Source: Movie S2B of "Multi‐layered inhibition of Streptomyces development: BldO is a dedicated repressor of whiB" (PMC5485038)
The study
The authors delete bldO, a gene for a putative transcription factor, in the filamentous bacterium Streptomyces venezuelae, and compare growth and development with the wild type and a complemented strain.

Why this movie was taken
It follows the bldO deletion mutant growing from spores in liquid DNB medium flowing through a microfluidic plate at 30°C. The strain carries FtsZ-YPet, a fluorescent fusion to the cell division protein FtsZ, expressed from the native ftsZ promoter and shown in yellow. FtsZ rings mark division sites: in this organism, scattered single rings mark vegetative cross-walls, and regular ladders of rings mark sporulation septa. Single panel, widefield, 100x objective; the matching DIC channel is a separate file. One image every 20 min, played at 5 frames per second; the clock (h:min) runs from 05:20 to 20:40 in the usable frames. No scale bar.

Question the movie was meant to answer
In cells lacking bldO, how do growth and the pattern of FtsZ rings change over time, and when and in how much of the biomass does each kind of division occur?

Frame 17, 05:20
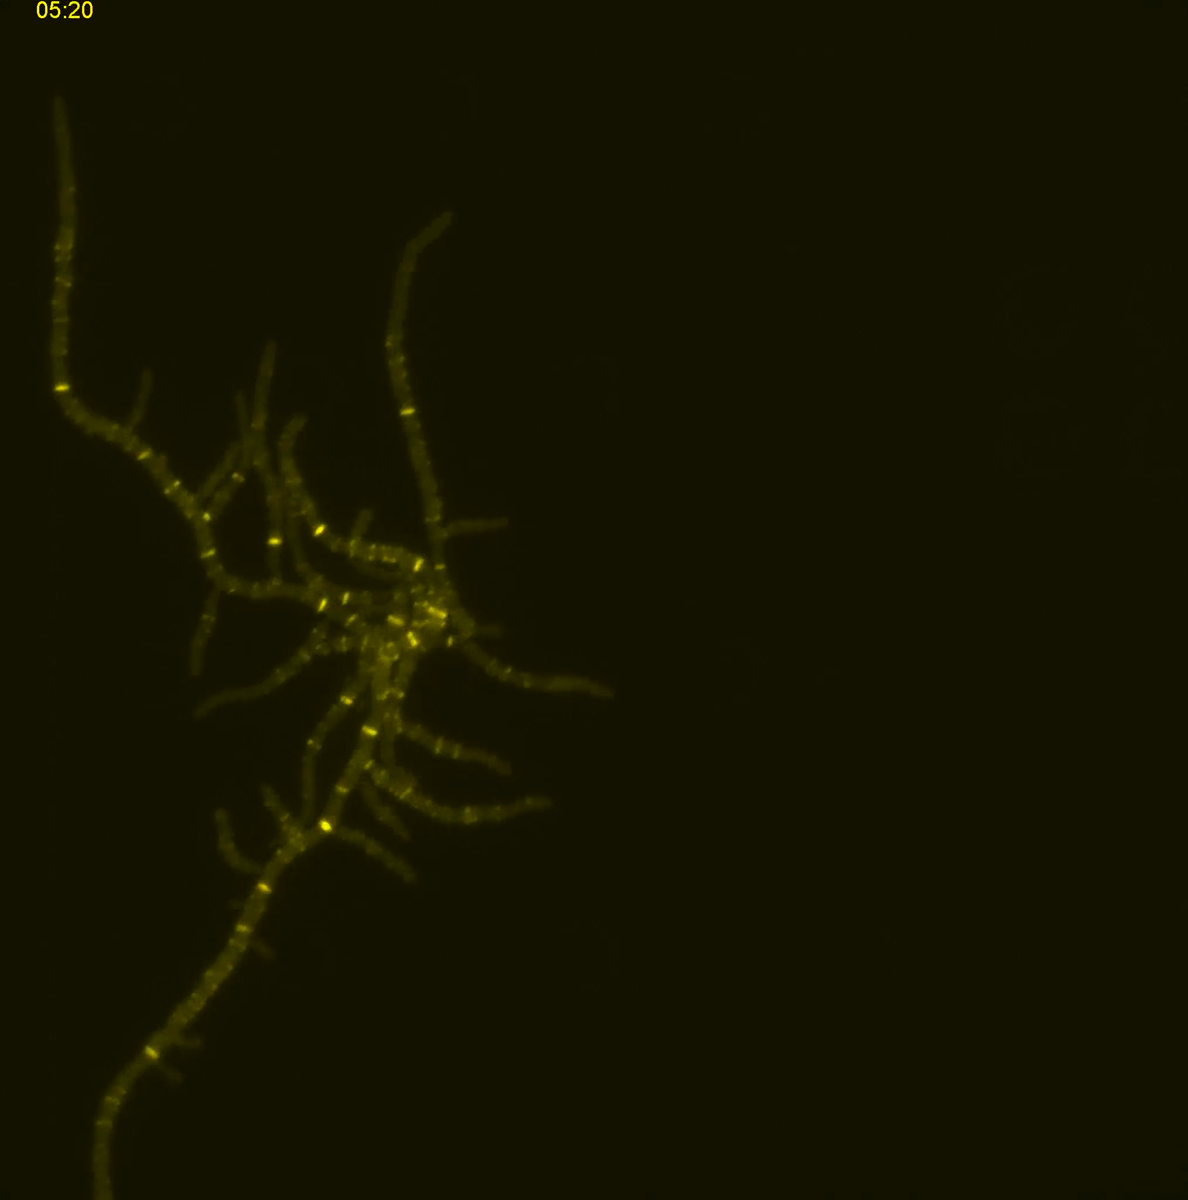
This young Streptomyces mycelium is a network of branching, multi-genome hyphae that has grown from the spore or spores now lost in its crowded centre. In this genus hyphae elongate by building wall at their tips, and new branches start when growth machinery assembles on the side wall. FtsZ is not needed for that growth. It polymerises into rings that direct septum formation, either as occasional cross-walls that leave compartments joined, or, in wild type, as ladders that cut sporulating hyphae into spores. The experiment asks whether losing the putative regulator BldO changes when, and in how much of the mycelium, the second programme replaces the first.

At 05:20 the mutant appears vegetative. Long leading hyphae radiate outward, one past the field edge, and short side branches emerge behind their tips, so several growth sites are probably active. Bright single FtsZ-YPet rings lie at irregular, wide intervals, mostly in the older centre and main trunks, as expected for cross-walls. Fainter bands and spots between them, close together in a few stretches, may be FtsZ assemblies that have not matured into rings. The distal ends hold mainly diffuse FtsZ. No hypha carries a long, regular ladder, so sporulation septation is not evident yet.

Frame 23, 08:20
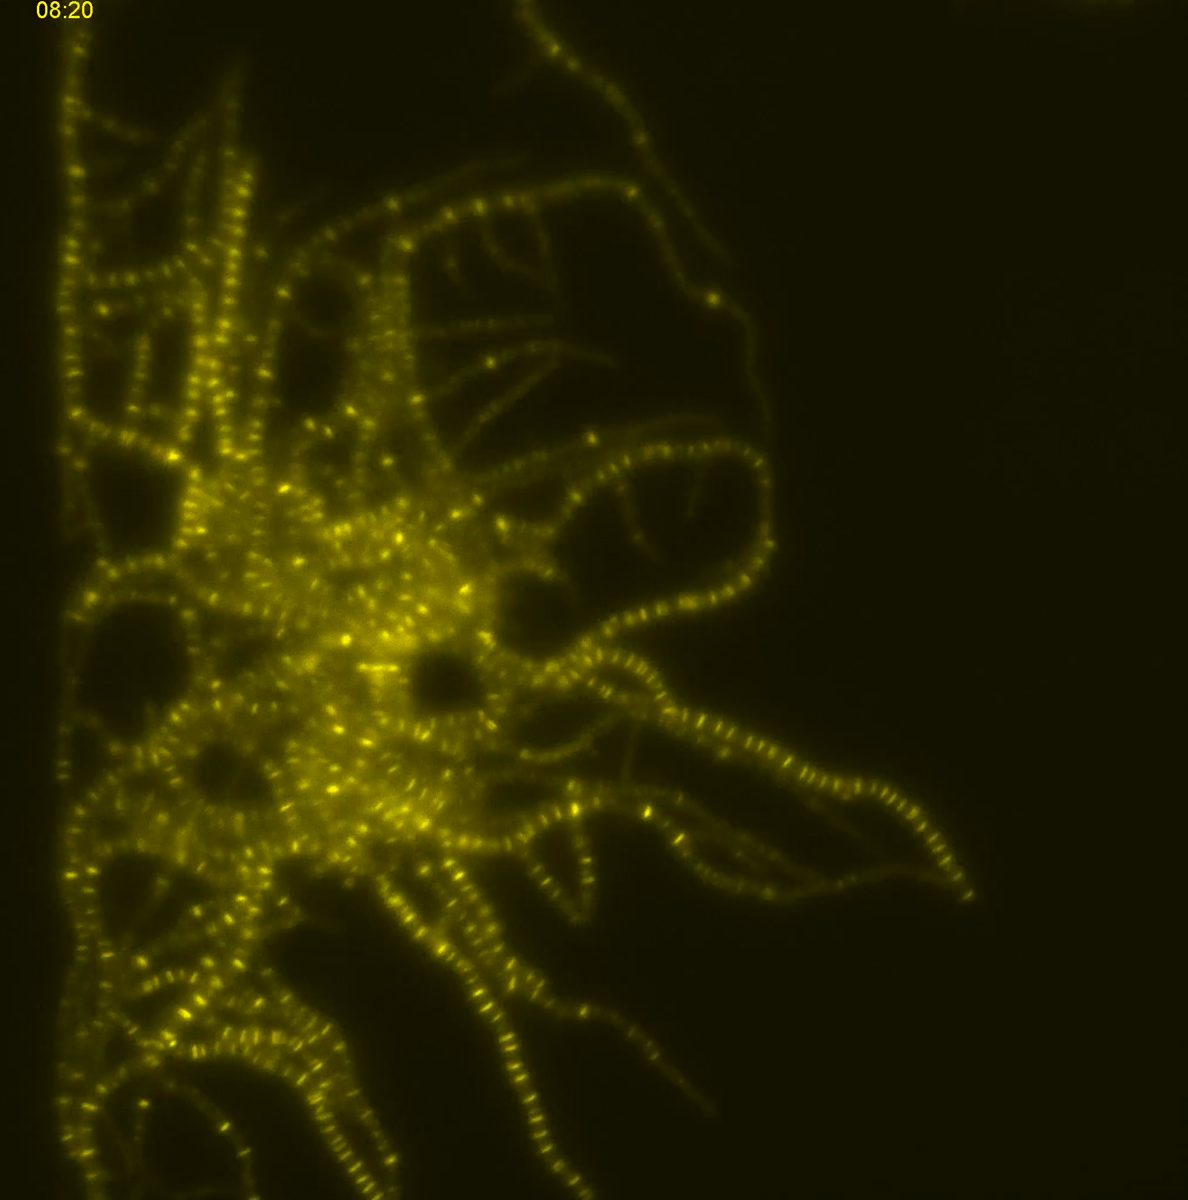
The mutant mycelium has moved from scattered cross-walls to sporulation-type division in much of its visible biomass. Until 06:40 it mainly grew: tips advanced, new branches filled the gaps, and single FtsZ rings stayed widely spaced. By 07:20 many hyphae carried crowded bands among the bright single rings. By 08:20 regular FtsZ ladders run through long hyphae on several sides of the colony, one almost to its tip, which had still been extending after 07:20. In that hypha FtsZ signal has nearly tripled since 06:40 and ring spacing has shrunk by about 40% since 07:20. The switch is therefore fast and nearly synchronous, but incomplete: thin outer hyphae and young side branches still hold diffuse FtsZ with few spots. The centre is full of rings, but overlap and blur prevent sorting them.

In S. venezuelae, WhiA and WhiB together activate ftsZ at the onset of sporulation [PMC4850268], and BldO represses whiB [PMC6428758], so its loss probably releases that pathway. In the matching wild-type movie the first ladders appear only at 13:00, in few hyphae, but its germ tubes also emerge about 3 h later, so only part of the delay is developmental. Rings show where septa are being directed; finished spores are not yet demonstrated.

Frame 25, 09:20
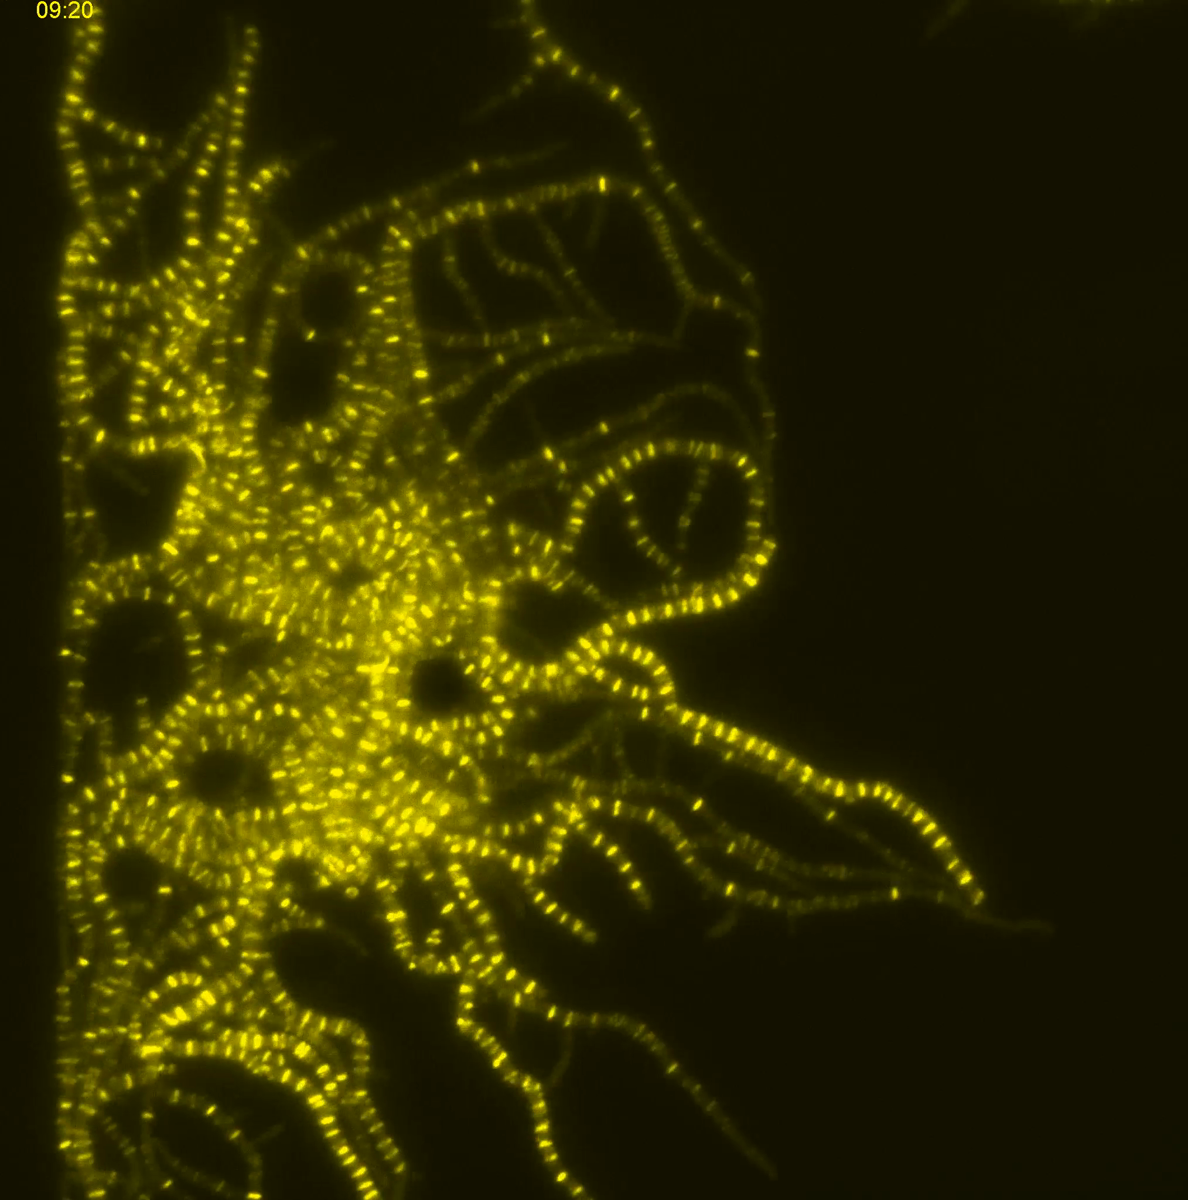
The mutant is committing most of its visible mycelium to sporulation-type division, as FtsZ gathers into denser, brighter ring ladders through nearly every thick hypha and around the crowded centre. The rings strengthen through 09:00 to 09:20, consistent with continued FtsZ supply and ring maturation, although 08:20 was less sharply focused. Young side branches that held mostly diffuse FtsZ now carry ring series, including those inside the large loop, so many were delayed rather than exempt.

Growth and division are separating between hyphae. The long ladder-bearing hypha has almost stopped extending, while thin hyphae lengthen: one beside its tip now passes it, and another lower down advances with few rings near its end. Tip growth therefore persists where the switch is weakest.

One laddered hypha in the open lower margin has kinked by 09:20, and two arms that met at their ends have separated. In the matching DIC images the kinked hypha is still straight at 09:00, then hinges at short notched segments, so septa there have probably begun to weaken about an hour after the ladder formed. A thin branch that grows against it may have helped to push it, but separated spores are not yet visible.

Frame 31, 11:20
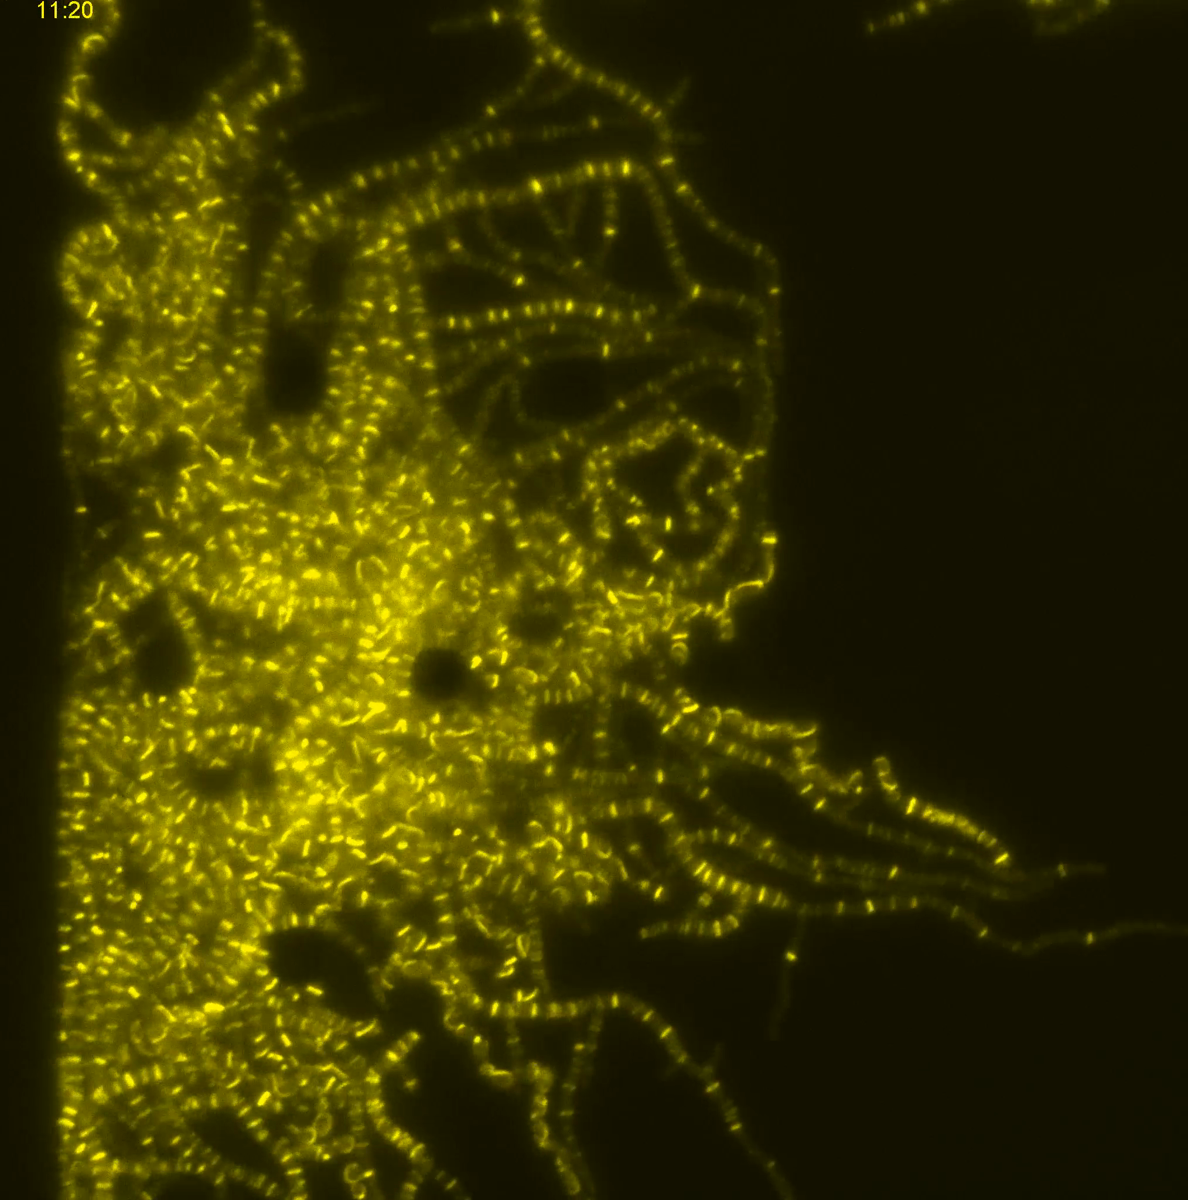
The mutant's earliest-dividing hyphae are now coming apart as their compartments round up and hinge at the joints, probably because septa are being completed. At 09:40 most ladders are still in line, but the long outer hypha already has its first kink. By 10:00 it and several lower ones bend into zigzags, and by 11:20 the outer hypha has a gap. The large loop follows, its lower limb folding first and the rest crumpling by 11:00 to 11:20. In the crowded biomass, aligned rings give way to randomly oriented bars, arcs and a few small circles, so FtsZ persists in displaced compartments. The arcs may be tilted rings or FtsZ along rounded cell ends.

The matching DIC images support septal separation: the zigzags become beaded chains of short, plump compartments, even at the open margin where little presses on them. They look like intact cells rather than emptied walls, but neither channel tests whether they are viable spores. The outer hypha folds roughly an hour and a half after its ladder forms; the clearest isolated ladder in the complemented strain stays straight for about three hours.

Late-switching hyphae stay intact: a thin branch beneath the upper arch gains a bright ladder, while the lower outer hypha grows past the field edge with sparse distal rings.

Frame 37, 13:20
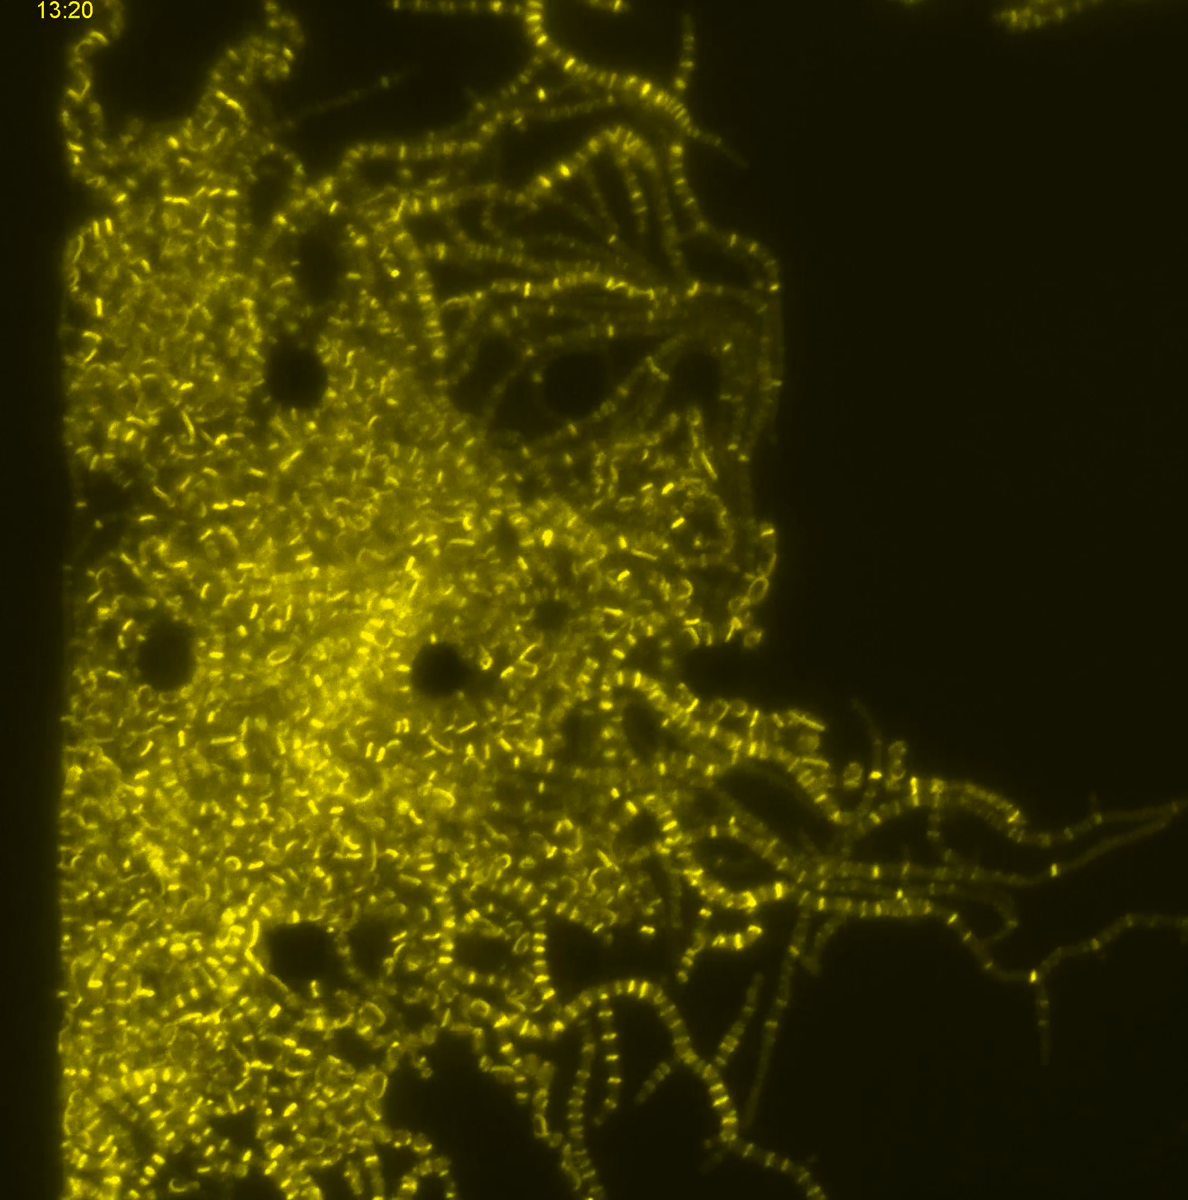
The mutant is now running two programmes side by side: its early-dividing hyphae remain in fragmentation while surviving hyphae still grow, branch and divide late. In the crowded biomass FtsZ persists as scattered bars, arcs and small closed outlines, with few long aligned ladders. Small outlined bodies now sit in the gap of the broken outer hypha; the matching DIC images show them to be plump, rounded compartments, with FtsZ at their edges. FtsZ has not cleared as it does in normal sporulation. In the wild-type and complemented movies the rings of folded ladders shrink to dots and dim within a few hours, whereas here the bars stay long about five hours after the first ladders. Constriction is probably stalled or incomplete in many compartments, although staggered new rings could add to the bars.

At the margin, a thin hypha reaches the field edge by about 13:00, and the lower outer hypha sends out a side branch with few rings. Behind such tips, FtsZ catches up: the lower trunk, the hyphae beneath the upper arch and several lower branches fill with closely spaced rings. Division thus appears to follow hyphal age, leaving the newest tips vegetative.

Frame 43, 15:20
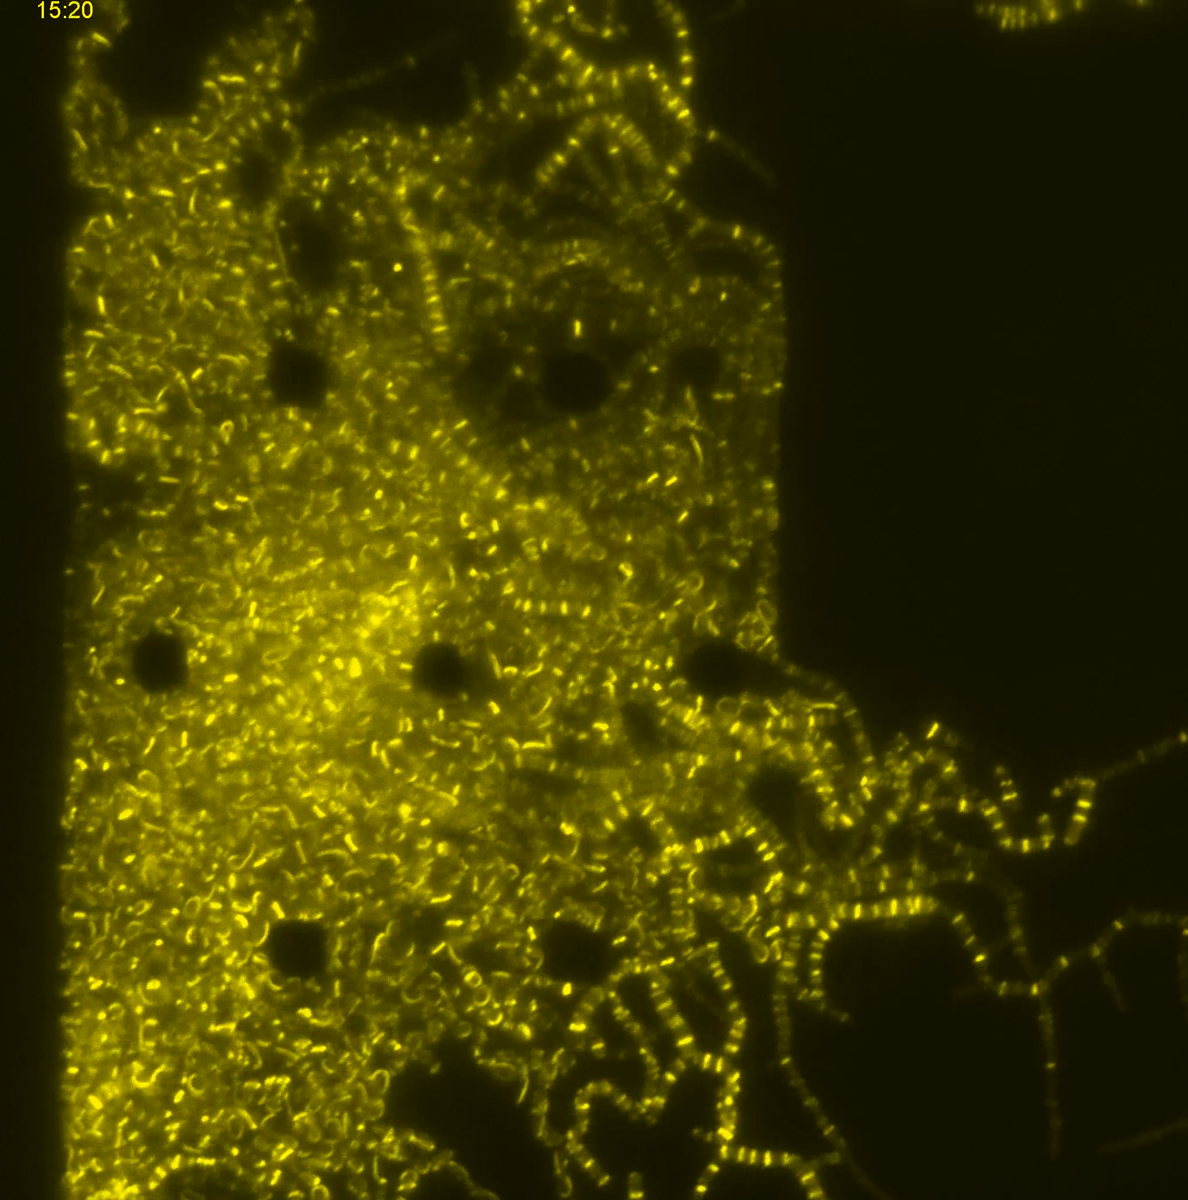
The mutant's later-switching hyphae are repeating the sequence of the first: rings fill in, then the filament breaks at its joints. The thin hypha alongside the broken outer one had only sparse rings at 13:20. It fills with a ladder by 14:20 to 14:40, bends sharply at 15:00 and has broken into separate pieces by 15:20, while the stiff laddered remnant of the first hypha hinges beside it. Ring filling to breakage thus takes about an hour and a half, as in the first hyphae. A neighbouring thin hypha bends at 13:40 to 14:00 with FtsZ streaked along the bend, and by 14:20 its outer part is gone, so it snapped or lysed and washed away. This recurrence suggests that each hypha runs its own division clock, probably set by local age or regulator levels.

The network beneath the upper arch loses the clarity of its ladders, but the matching DIC images show most of its hyphae still long and continuous. That change is therefore ring loss or blur among stacked hyphae rather than fragmentation.

Growth still feeds the process. The pendant side branch of the lower outer hypha lengthens while gaining rings along its shaft, a new twig appears nearby, and a faint lower branch matures into a bright ladder. In the dense biomass FtsZ arcs still persist, from stalled septa, staggered division or both.

